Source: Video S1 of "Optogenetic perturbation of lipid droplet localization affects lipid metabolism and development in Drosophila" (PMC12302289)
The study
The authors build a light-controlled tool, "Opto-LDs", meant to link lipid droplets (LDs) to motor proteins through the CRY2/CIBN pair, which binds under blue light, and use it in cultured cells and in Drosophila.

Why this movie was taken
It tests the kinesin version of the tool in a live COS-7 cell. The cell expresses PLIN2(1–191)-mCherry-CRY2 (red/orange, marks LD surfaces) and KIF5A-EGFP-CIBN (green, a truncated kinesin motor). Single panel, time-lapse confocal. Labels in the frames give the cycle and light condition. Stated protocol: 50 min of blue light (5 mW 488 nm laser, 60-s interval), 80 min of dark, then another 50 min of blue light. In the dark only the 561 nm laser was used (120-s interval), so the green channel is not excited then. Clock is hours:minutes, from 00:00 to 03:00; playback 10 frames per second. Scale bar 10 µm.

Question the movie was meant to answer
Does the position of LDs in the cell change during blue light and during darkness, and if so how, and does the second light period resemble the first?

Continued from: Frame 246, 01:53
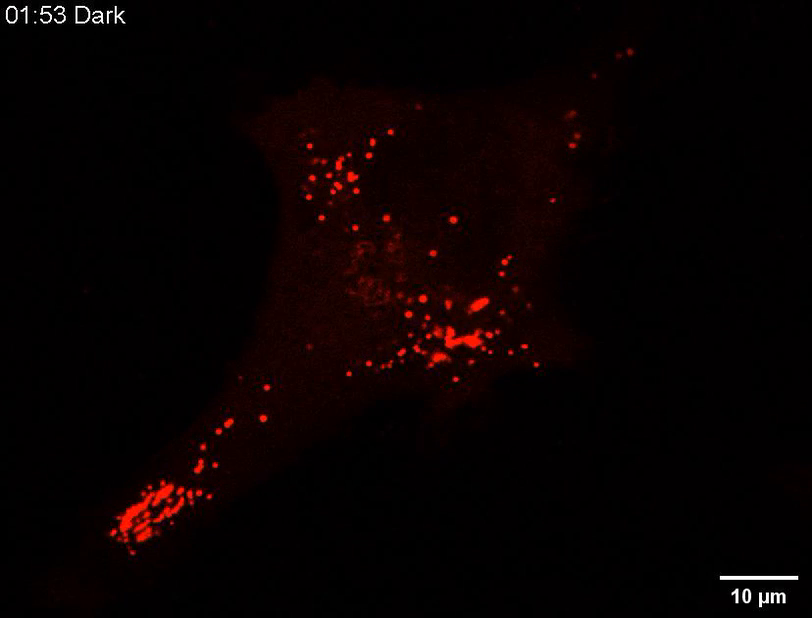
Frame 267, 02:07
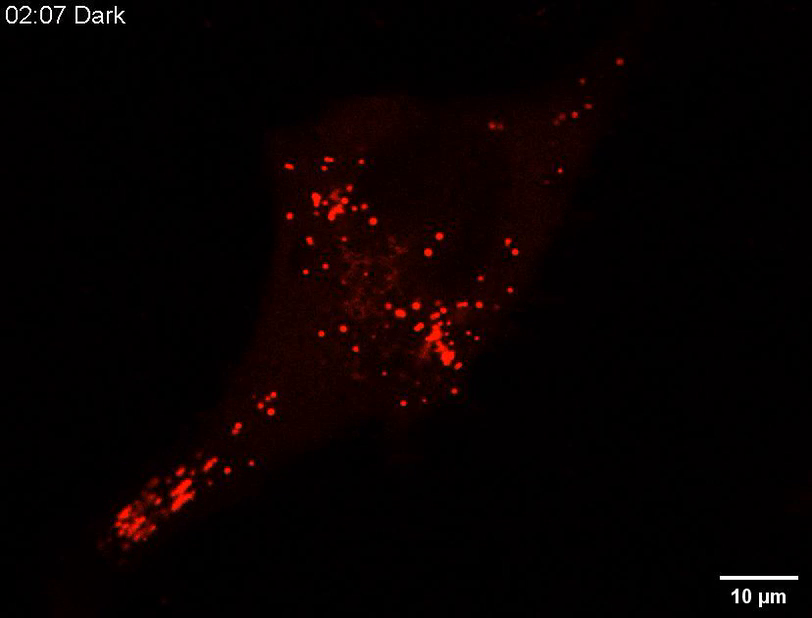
Released droplets keep working inward, but they also regroup, so recovery is not a steady scattering. Near the former corner store, droplets separate until about 01:59, then gather by 02:07 into a looser cluster some 4 µm closer to the stationary PLIN2 haze, while a few appear along its flank. The corner retracts about 3 µm and may carry some of them. If the haze marks the Golgi region near the centrosome, dynein would deliver droplets there; this is a guess.

The main mass breaks apart and re-forms as a narrower streak as its outer corner retracts. Droplets from the file toward the long arm leave the edge and enter the interior.

In the long arm, the store lengthens to about 15 µm and splits into two bunches. Trailing droplets catch up with leaders that hardly move at the arm's base, suggesting scarce tracks or pauses there. The arm's faint tip now reaches at least 12 µm beyond the store, so these droplets have left the plus-end zone partly by moving in and partly because the cell grew past them. Most still lie in the outer part of the arm, so nearly 80 minutes of darkness has not restored the starting arrangement.

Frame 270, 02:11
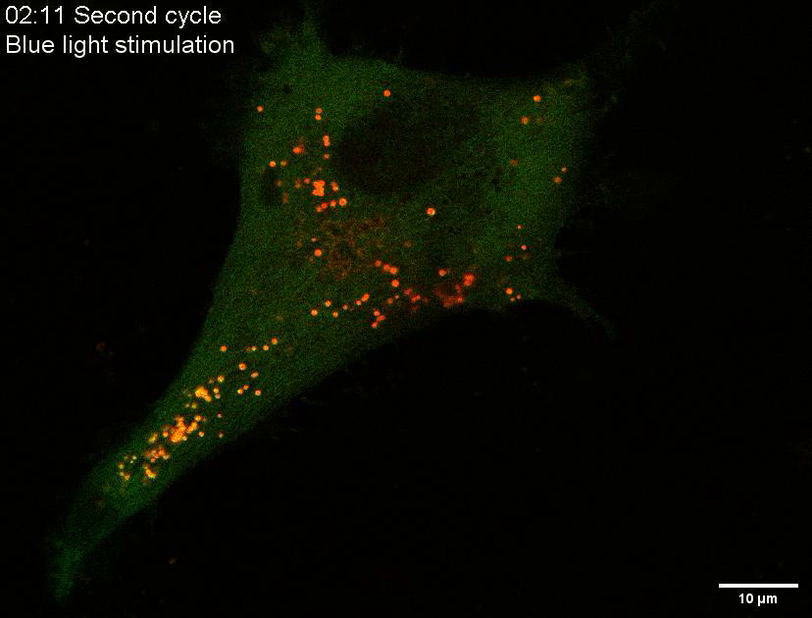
The cell enters its second light period with droplets farther inward, and no outward transport is evident yet. Against the PLIN2 haze, the bulk of the long-arm store lies roughly 6 µm closer to the cell body than at 02:07, now as loose bunches and single droplets. The corner cluster lies slightly nearer the haze. The main mass has thinned, and droplets spread toward the arm's base. Cell shape and position changed considerably across the switch, so I would not derive a speed.

KIF5A, excited again, fills the cytoplasm and fills in the faint outer arm seen in darkness: it continues some 17 µm beyond the outermost droplets. The droplets therefore did not follow the arm as it re-extended, in contrast to their tracking of a growing edge under light. Long-arm droplets carry about twice as much KIF5A relative to PLIN2 as those near the nucleus: either rapid recapture or links that survived darkness. Survival alone fits poorly with their failure to advance, so recapture is more likely. Motor signal at the droplet-free tip suggests free KIF5A accumulates near plus ends.

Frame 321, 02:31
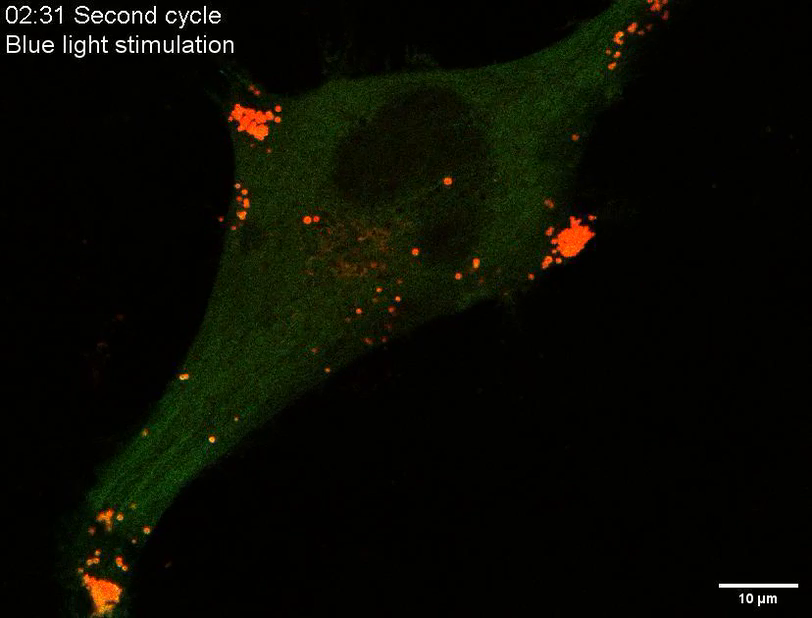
Blue light quickly restores outward kinesin transport, so 80 minutes of darkness left the tool functional. The bulk of the long-arm store travels about 11 µm within the first minute and by 02:14 has covered roughly 14 µm to the tip where free KIF5A had gathered, supporting plus ends there. This is faster than the first period, when the mass entering this arm moved about 6 µm in its first minute and filling the tip took some 11 minutes. Probably these droplets, already spread out and lined up in the arm, need no release from a crowded interior. KIF5A also lines up in fibres along the arm, probably bound to microtubules.

Elsewhere, droplets leave the nuclear flank and the main mass more gradually, first in files along the edge. Their end points shift with the cell: two groups form near the former corner store, one entering a protrusion that then retracts, and by 02:31 most sit in one corner mass. On the opposite flank, droplets divide between another compact corner mass and the opposite arm.

The response therefore repeats, though not the exact destinations. A few interior droplets remain, and the one over the nucleus barely moves. The stationary PLIN2 haze again argues against bulk cytoplasmic flow.

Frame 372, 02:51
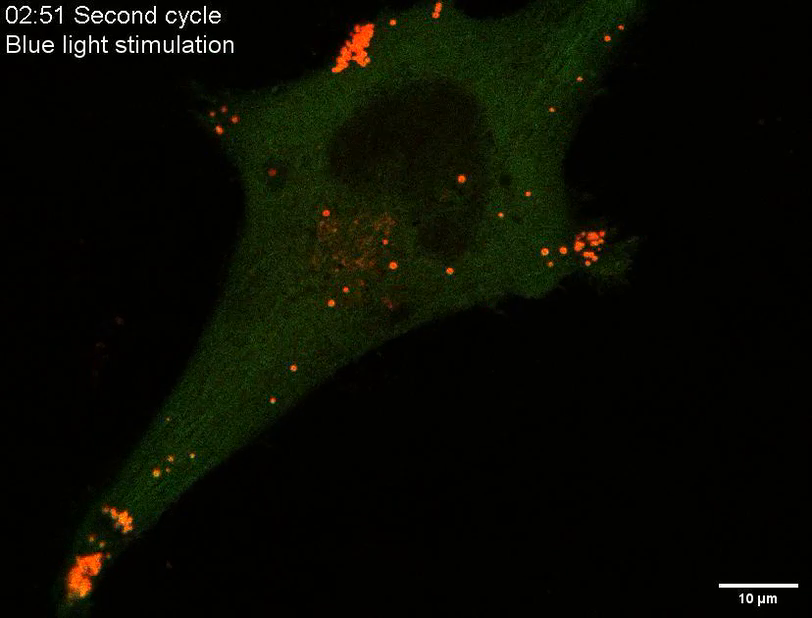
Kinesin still holds droplets at the periphery, and they are redistributed as the cell changes its outline. On the opposite flank, the compact corner mass unpacks between 02:33 and 02:37 as its corner retracts, becoming a file along the edge toward the opposite arm. A new ruffled protrusion forms next to it, and droplets gather at its base from 02:41 while the file thins, some of it probably leaving the field. Retraction may have started this, but movement toward two separate ends suggests motors then engaged different microtubules. The first period's side corner emptied similarly.

The other corner mass slides about 16 µm along the edge beside the nucleus as that edge bulges outward. When its old corner re-extends by 02:48, only a few droplets enter, so most of the mass did not switch back.

Stragglers still run down the long arm, whose store stays near the tip. Interior droplets thin slowly, and the one over the nucleus again hardly moves.

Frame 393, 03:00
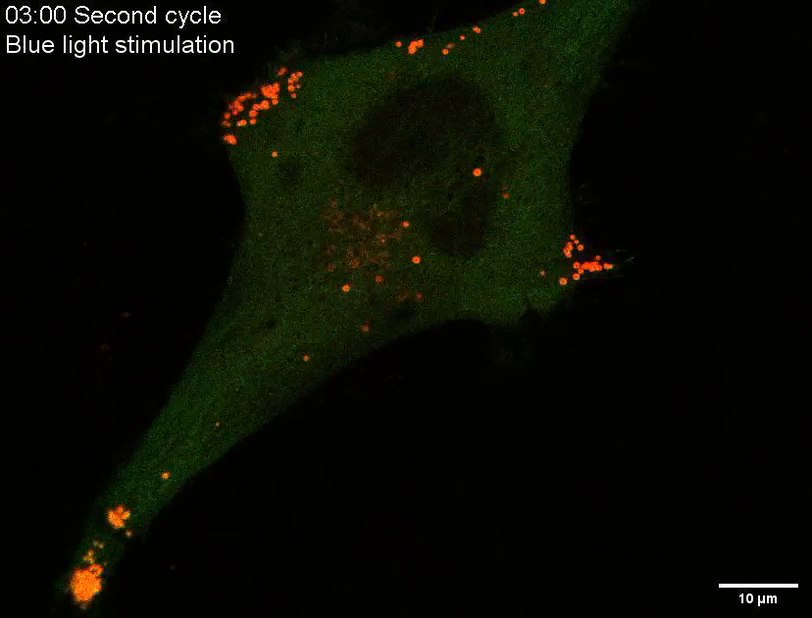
Kinesin keeps the droplets at the edge as the experiment ends, but they again change end points within minutes. The mass beside the nucleus unpacks by 02:53 into a file running both ways along the edge, and by 03:00 most of it has reached the re-extended corner about 14 µm away, while a smaller file heads for the opposite arm. So my statement that most did not switch back held only briefly. Probably new plus ends in the re-extended corner captured motor-bearing droplets.

On the opposite flank, droplets advance in file into the narrowing protrusion, joined apparently by one from beside the nucleus. Several near the PLIN2 haze leave for the long arm, whose richly KIF5A-labelled stores stay near the tip.

The two light periods thus agree in outward transport, separated by partial, slow inward recovery in darkness; destinations follow the changing cell outline. A few interior droplets resist, including the one over the nucleus, perhaps short of motors or tethered.

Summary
PLIN2(1–191) anchors CRY2 on the droplet surface. Blue light should bind it to CIBN on truncated KIF5A, which walks toward microtubule plus ends. At 00:00 droplets were concentrated beside the nucleus and at the base of the long arm. Within three minutes they streamed toward several edges, the leading ones carrying more KIF5A signal. By 00:19 most sat in compact stores at the cell's corners and the long-arm tip. Slower export continued to 00:49, leaving a small interior pool, while stores shifted and split as edges remodelled. In darkness the stores loosened by 01:05, and by 02:07 droplets were dispersed and partly farther inward, probably through restored two-way transport with a weak inward bias, after CRY2 released the motor. Many still remained in the long arm, but its tip had grown past them. The second light period, from 02:11, drove droplets outward again within minutes, fastest in the long arm, and held most at the periphery to 03:00, though they changed end points as edges extended and retracted.

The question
Yes, droplet position follows the light. Blue light moves most droplets from the interior to the edges: the share of visible droplet signal within 15 µm of the PLIN2 haze beside the nucleus falls from about 60% at 00:00 to 13% at 00:19 and 7% at 00:49. Darkness disperses them and returns some inward, slowly and incompletely; the share is about 37% at 02:11. The second period repeats the outward shift (7% by 02:31, still peripheral at 03:00), with somewhat different destinations and less compact stores in places. Droplets outside the field or focus are not counted. For this cell the movie answers the question clearly on outward movement and repeatability, but only partly on full reversal. It shows one cell in one focal plane, and motor release cannot be seen because KIF5A is not excited in darkness. It has no control of its own, but in the paper's companion movie of a COS-7 cell without the motor construct, droplets stay largely in place through about 30 minutes of blue light, so light alone is an unlikely cause.

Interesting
1. Under light, droplet stores changed end points as the outline changed, for example at a new protrusion at 00:40–00:46 and a re-extended corner by 03:00. In darkness the long arm re-extended, leaving some 17 µm empty of droplets by 02:11, and light filled it within minutes. New microtubule plus ends may capture motor-bearing droplets. I am moderately sure, since edges could also carry droplets passively. Imaging EB3 or labelled tubulin, with and without nocodazole, would test this.

2. A few droplets resisted light, and one over the nucleus barely moved in either light period. They may carry few motors, lack tracks or be tethered to the ER. The persistence is clear, but the cause is a guess. KIF5A per droplet, three-dimensional microtubule and ER imaging, and dynein inhibition could separate these.

3. Packed stores separated again into individual droplets, fastest at the corner by 01:25 and slowest in the long arm. Contact therefore seems largely reversible without wholesale fusion, and crowding may limit recovery. I am fairly sure of the separation, less of the cause. Droplet volume measurements, and a CRY2 mutant with reduced oligomerization, would test fusion and adhesion.

